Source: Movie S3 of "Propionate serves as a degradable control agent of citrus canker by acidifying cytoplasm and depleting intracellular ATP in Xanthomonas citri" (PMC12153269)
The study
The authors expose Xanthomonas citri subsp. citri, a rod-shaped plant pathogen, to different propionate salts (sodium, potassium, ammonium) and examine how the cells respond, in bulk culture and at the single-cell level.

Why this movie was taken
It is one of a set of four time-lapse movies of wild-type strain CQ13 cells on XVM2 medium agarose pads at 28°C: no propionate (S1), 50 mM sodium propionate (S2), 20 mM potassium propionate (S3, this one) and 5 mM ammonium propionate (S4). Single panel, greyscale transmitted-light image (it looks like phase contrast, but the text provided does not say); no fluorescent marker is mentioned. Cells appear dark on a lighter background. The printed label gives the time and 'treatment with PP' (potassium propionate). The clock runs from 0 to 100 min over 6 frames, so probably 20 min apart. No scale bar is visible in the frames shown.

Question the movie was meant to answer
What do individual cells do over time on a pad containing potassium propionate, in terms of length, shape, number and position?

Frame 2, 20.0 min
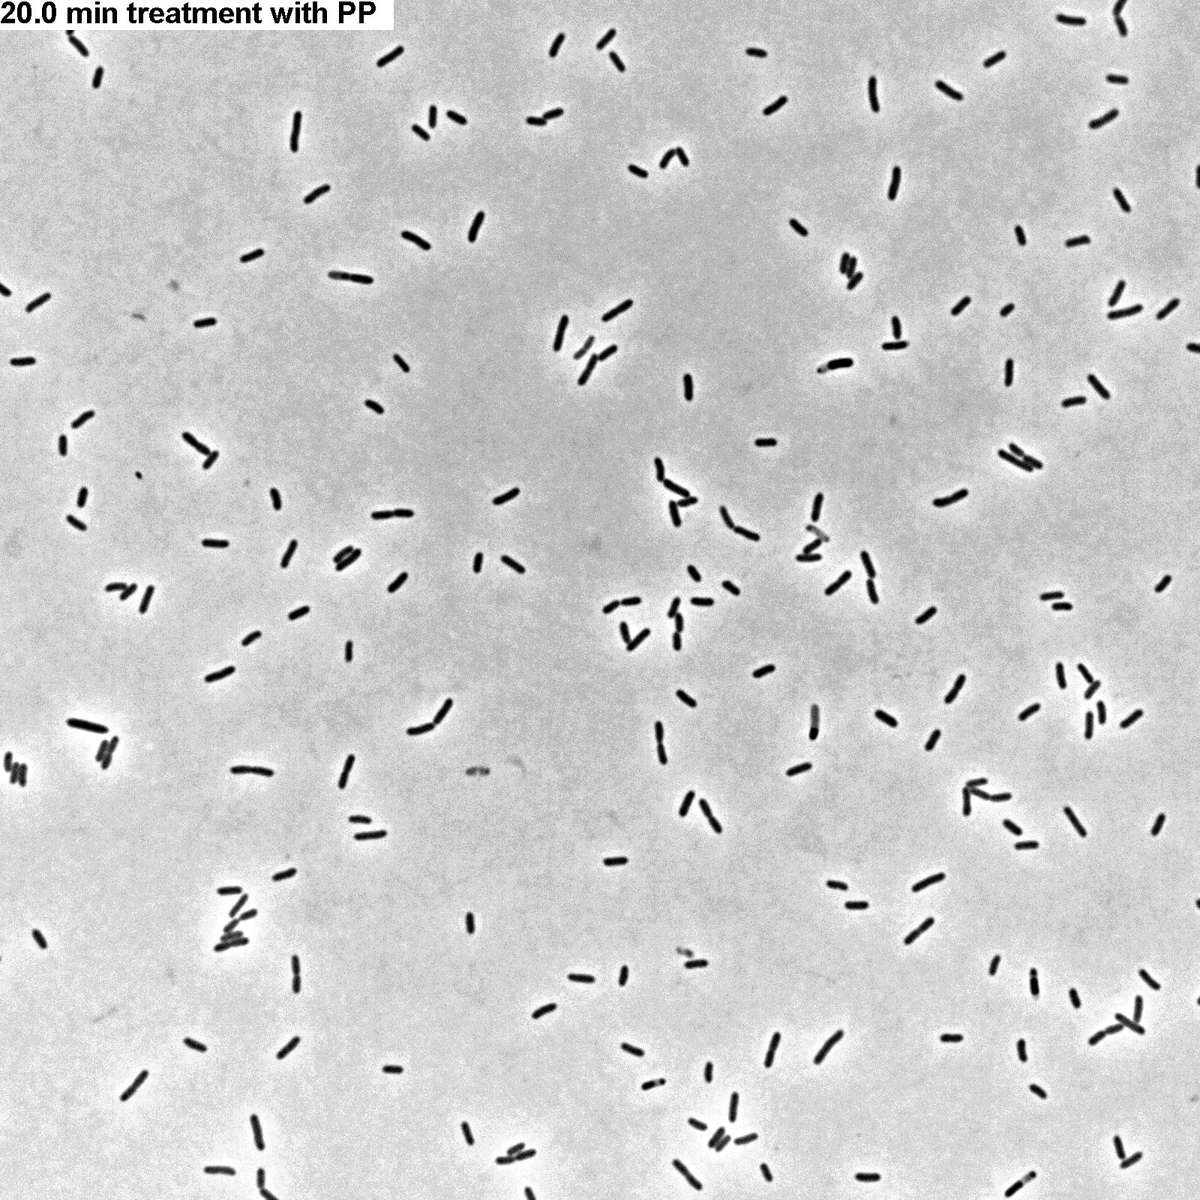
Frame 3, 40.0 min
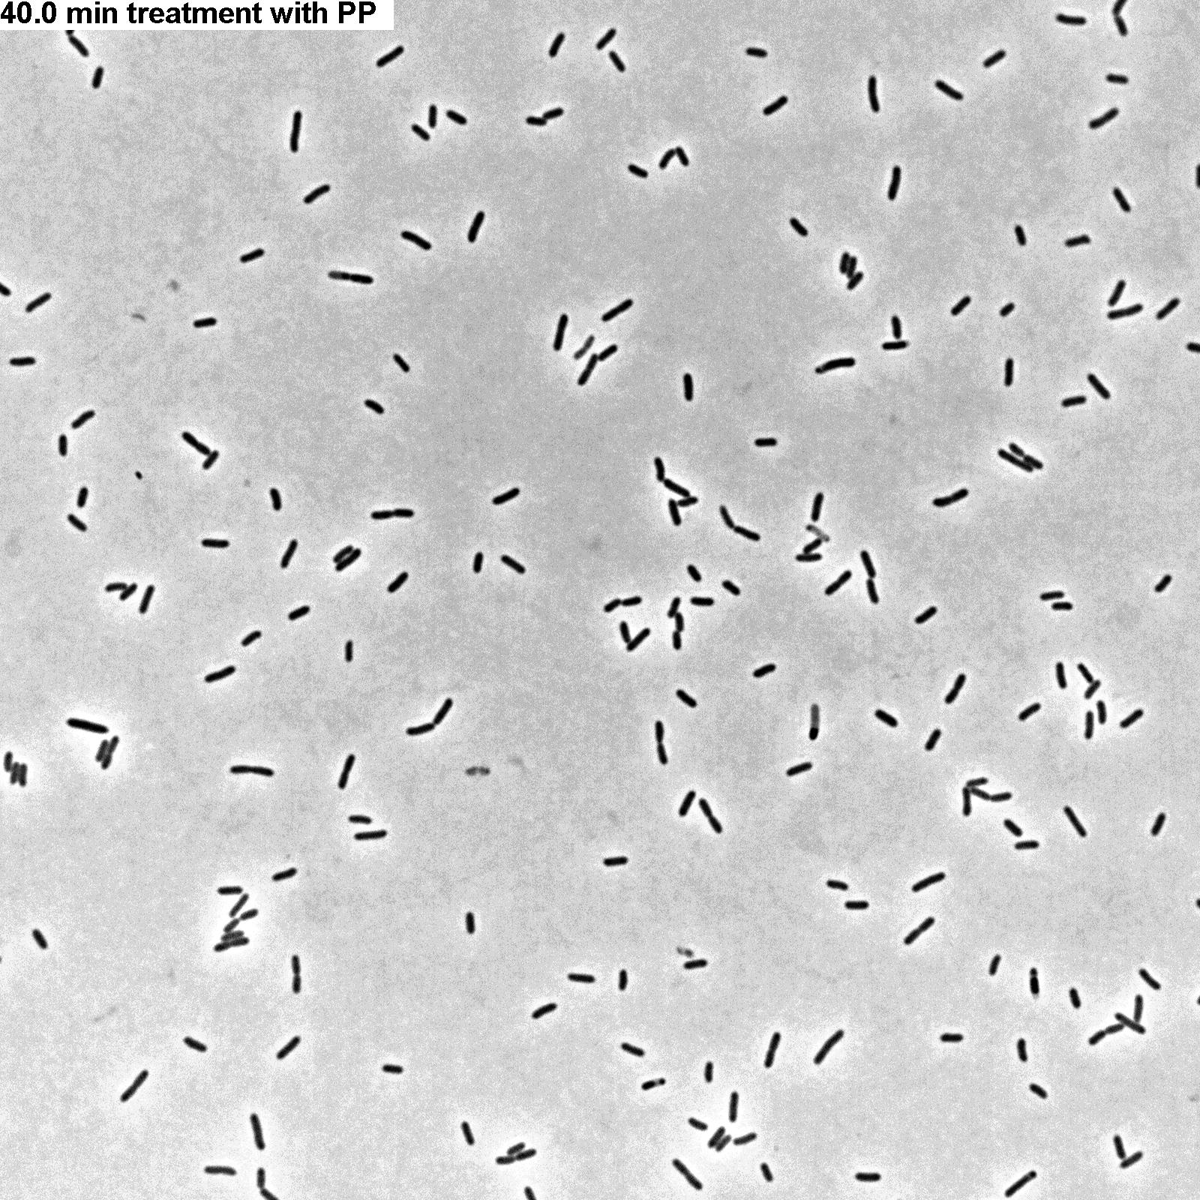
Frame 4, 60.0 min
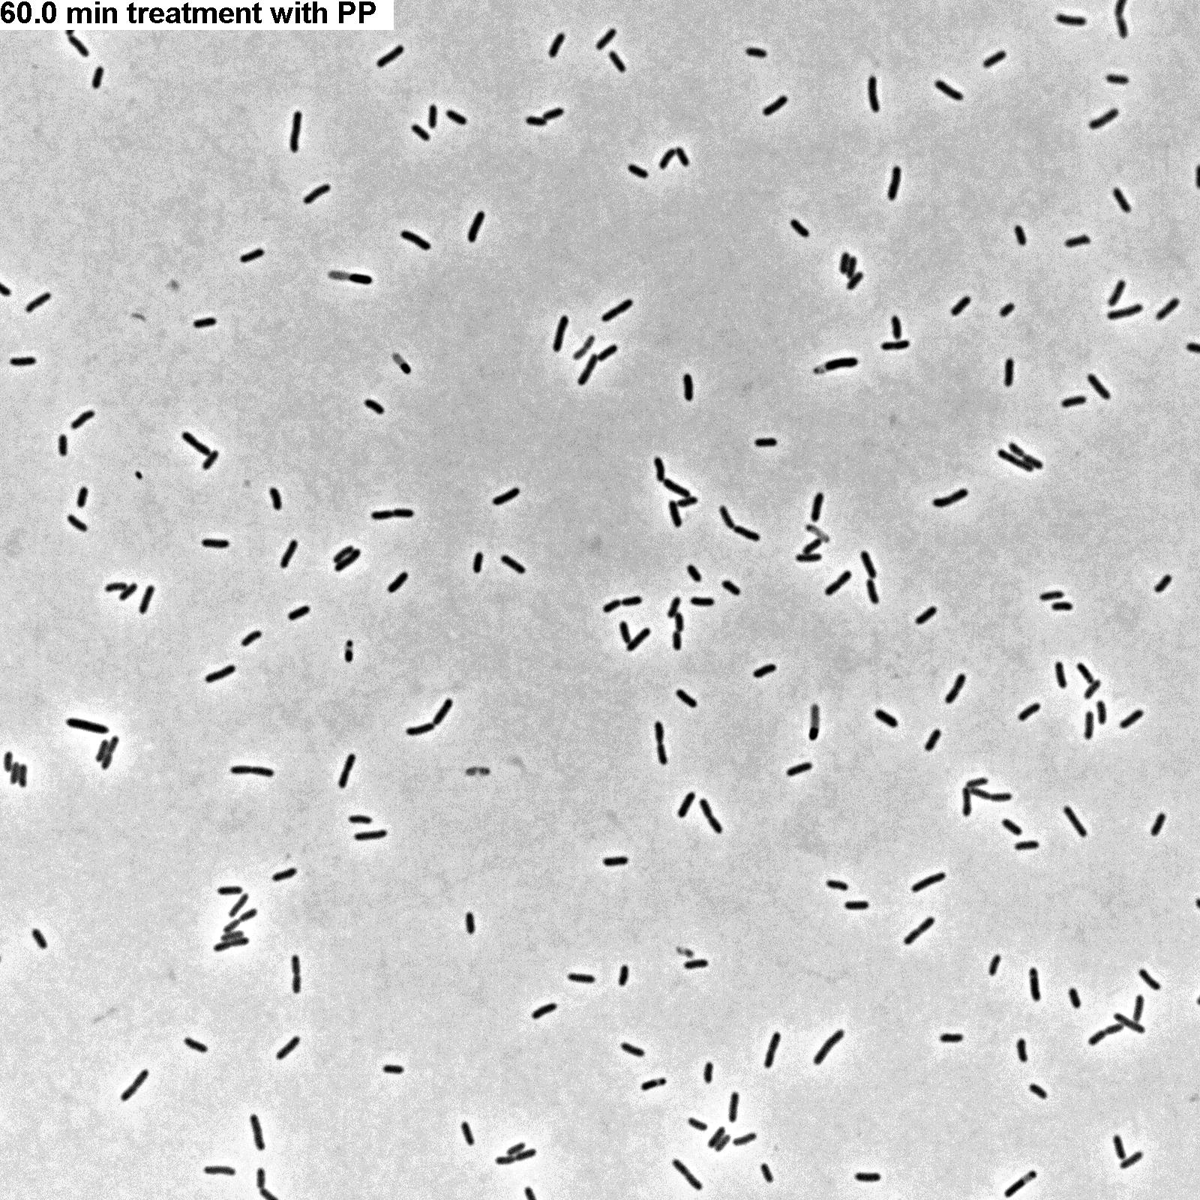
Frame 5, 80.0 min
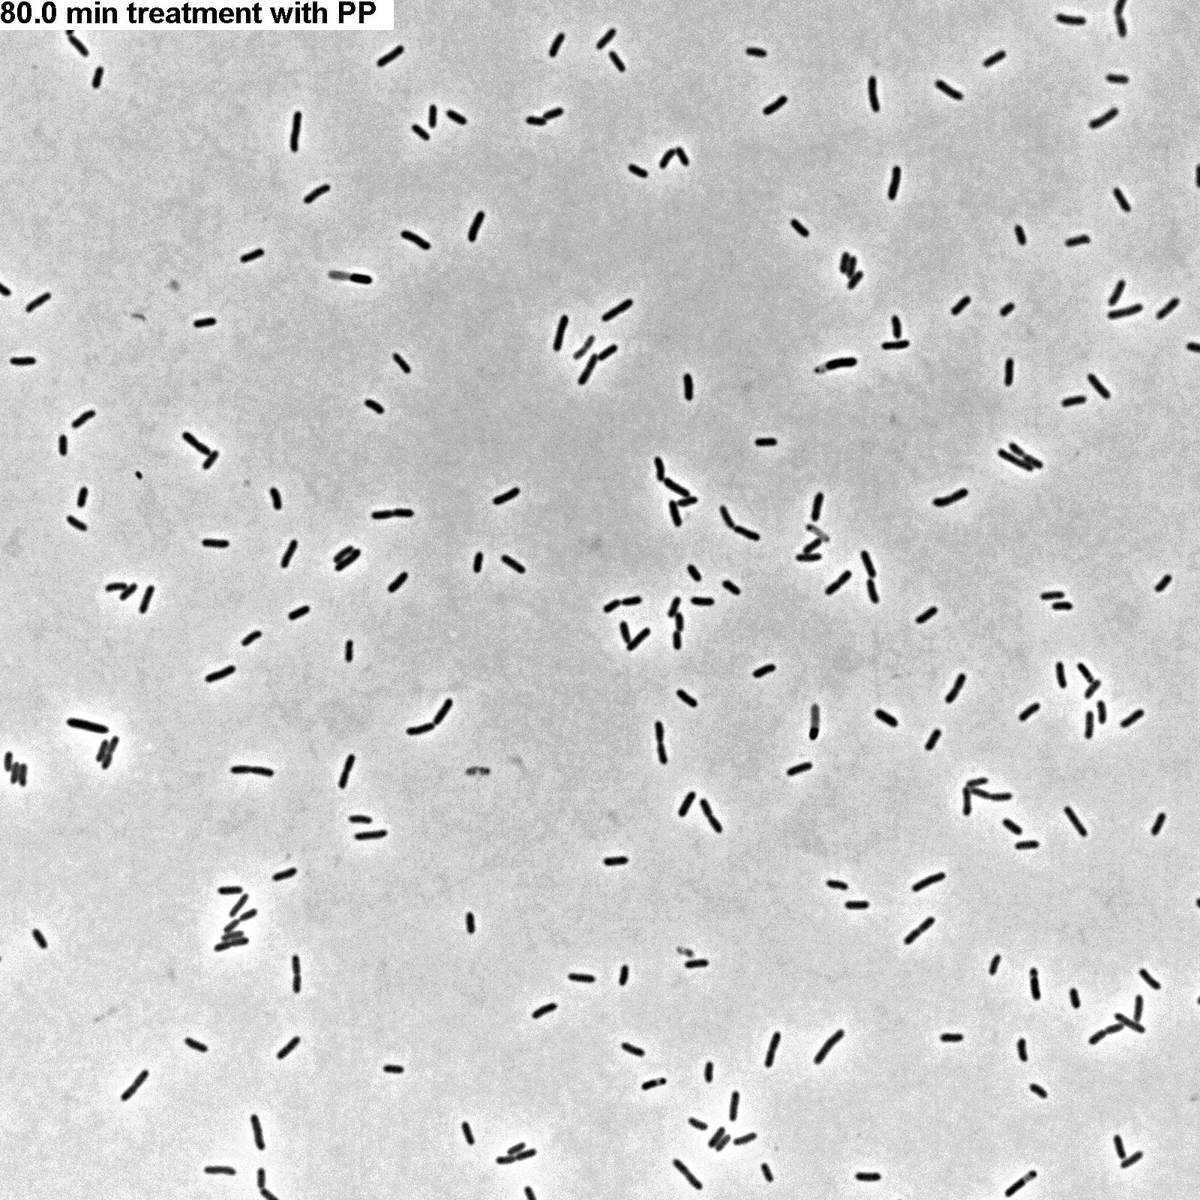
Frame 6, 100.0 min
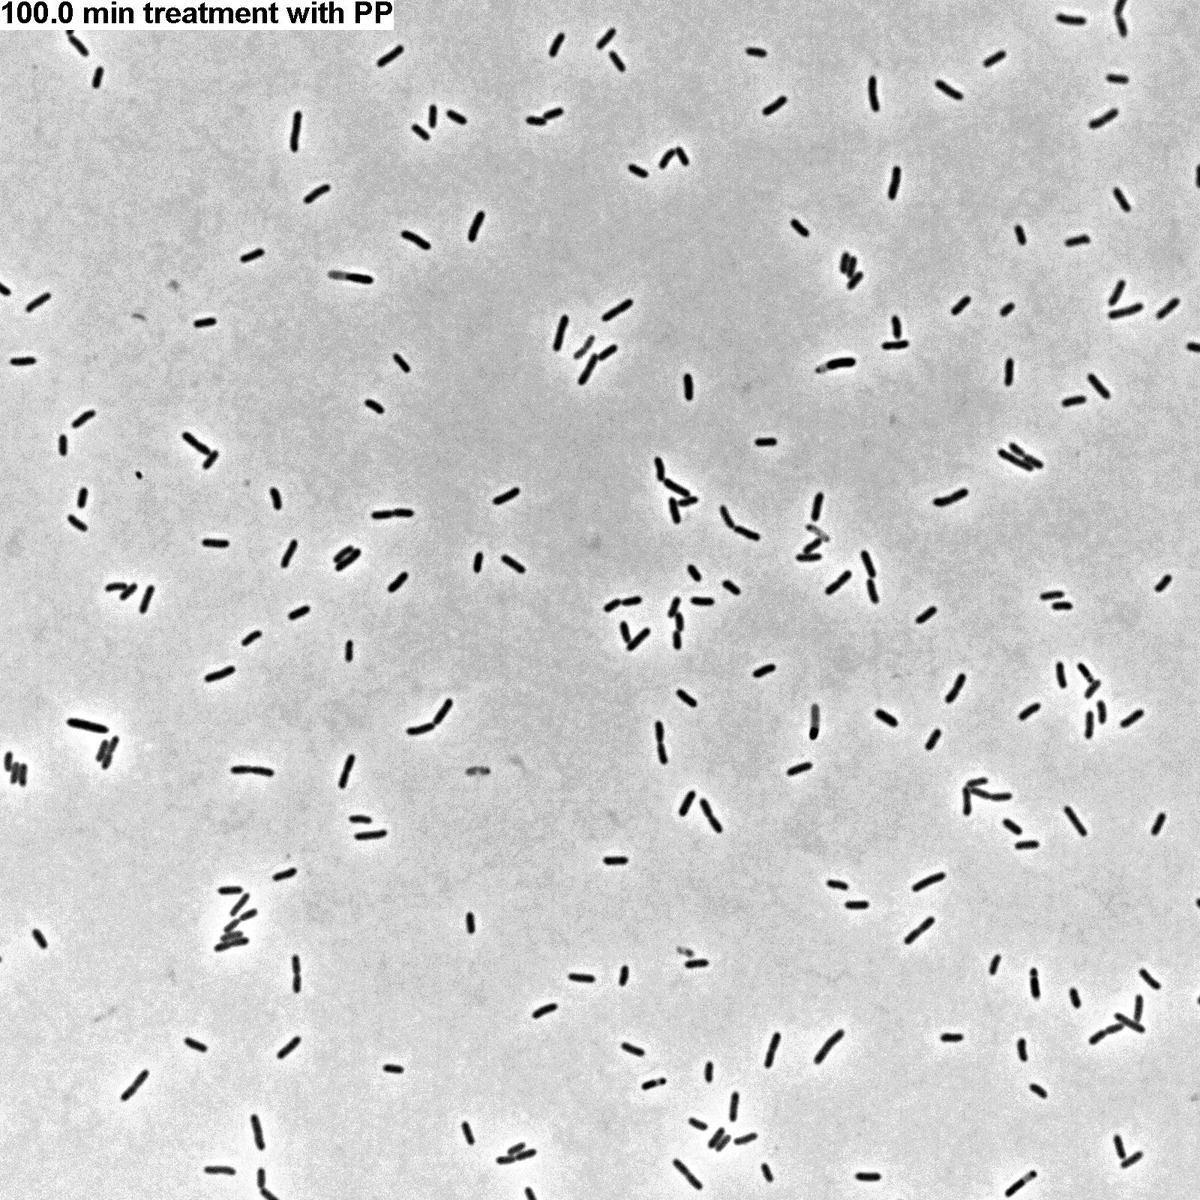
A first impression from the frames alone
A uniformly dense short rod loses density over about half its length at 60 min and is dense again by 80 min. Seen: the rod is dense at 40 min, half pale at 60 min within nearly the same outline, and dense from end to end at 80 and 100 min. Known: bacterial cytoplasm can shrink from the wall and re-expand if the membrane stays sealed. Inference: this non-growing cell underwent a transient loss of volume and recovered, so at least some arrested cells may retain a working membrane and ion or solute uptake. That would favour growth arrest over death, which the background does not address.

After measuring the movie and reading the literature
Arrested bacterium's contents pull back, then refill
On a pad with potassium propionate, 2 of about 138 separate non-growing citrus canker bacteria briefly emptied part of their shell and were full again 20 minutes later, at the same time as nearly all cells in view looked slightly smaller; what caused this was not tested.

The tests that would settle mechanism (a membrane or cytoplasm marker, a focus series, faster frames, a KCl control, dye exclusion) cannot be run on these files.

The cell does what the first reader said. It is dense for 40 min, has one pale half with a sharp border at 60 min, and is dense again at 80 and 100 min. Frames are registered to 0.2 px, edges and halos are unchanged, and debris does not fade. The pale half loses about a quarter of its darkness while the other half gains about a third and widens. That fits cytoplasm withdrawing and condensing within its wall, although clipped blacks prevent a mass balance.

The full cycle is rare: 2 of about 138 isolated rods, the second with a central gap that tilt of one end would not give. Including partial changes, five sites lose density between 40 and 60 min, when the median of 157 rods loses about 4% of its darkness. With ammonium propionate, 1 rod of about 137 is pale in the three frames where cells are smallest and full in the other three; with sodium propionate, 1 rod of about 140 has a pole that fills as cells swell. Untreated, none was found among 64-96 testable rods per frame; the six hits viewed were constrictions. At these rates that zero does not tie the effect to propionate.

I favour reversible plasmolysis-like retraction in these rods (about 85%). A pad-wide water shift as the trigger is only an even bet. Against it: both rods are full at 80 min while cells are still small; the ammonium rod is pale at 0 min when size is ordinary; one pole fills at 60 min; a sodium pole retracts further while cells swell; cell positions show no pad contraction; and a focus change could produce the dip. A cell-private event, as the first reader proposed, stays possible at about 35%. Refilling suggests a sealed membrane in these cells, but passive water return suffices, so uptake is not shown, and two rods cannot decide arrest versus death for the population.

The paper uses the movies for delayed division and slow elongation; Fig 1G crops out the target, and growth arrest rests on colony counts and ATP. The supplementary figure PDF was not opened; its legends list no time-lapse cells. The nearest paper opened shows polar retraction and recovery in about 20 min after sucrose shock in E. coli. What is left as new is the same behaviour without an imposed shock in arrested Xanthomonas, and an unopened paper on plasmolysis in starving bacteria may already cover the principle.

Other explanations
1) Cell-private transient loss of turgor or membrane potential with recovery (the first reader's version): about 35%. For: only 2 of about 138 rods switch fully, one pole moves the opposite way, and the paper reports membrane-potential and ATP defects. Against: five losses in one interval with a population dip, and the AP match. 
2) Tilt or focus: about 8%. For: no focus series; some rods rock (790,524 in SP; 410,370 in AP); target outline about 3 px longer at 60; a focus change could cause the 4% dip. Against: uniform pale end with a sharp border, neighbours sharp, edge gradients flat, central gap in the second rod. 
3) Lysis of one of two daughter compartments: under 3%; density returns in full. Permanently half-pale rods such as (815,710) may be this. 
4) Frame error, compression or display scaling: under 2%. 
5) Another cell moving in or out: under 2%; same outline, none seen leaving.

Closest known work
Nearest opened: PMC3325977 (passages read): E. coli after sucrose shock; the inner membrane leaves the wall mainly at the poles and volume recovers over about 20 min. Same: polar retraction with refilling on a compatible timescale. Differs: imposed large shock, fluorescent markers. Left as new: retraction and refilling with no imposed shock in propionate-arrested Xanthomonas, 2 of about 138 rods. 
PMC8418109 (passages read): plasmolysis bays in phase contrast on pads with 20% sucrose; imposed shock, no tracking on pads. 
PMC12442806 (not in the open collection; title only): Schink et al., survival of starving bacteria depends on ion homeostasis that maintains plasmolysis. Possibly nearer than either; unchecked, so it could remove the novelty. 
PMC8386018 (abstract only): plasmolysis at cell tips in E. coli nlpI/mlaE mutants, by electron microscopy. 
PMC11774018 (passages read): LL37 on non-growing E. coli; nothing matching. 
Eight searches returned no report in Xanthomonas or under propionate.

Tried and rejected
Pad contraction at 60 min: none in PP. Display or illumination change: debris and pale bodies did not fade. First interior-pale detector missed the target because it required depth over 3.2 px, so its negatives were discarded; a check crashed. The axis-profile detector recovers the target and the gap rod, but misses short subpolar segments and clusters, so counts are minimum values. It also flags (345,276) at 0 min, so that rod was not fully dense at the start. Many a check hits in AP and SP were rods rocking. The synchrony and the AP match were noticed after looking and are not pre-planned tests.

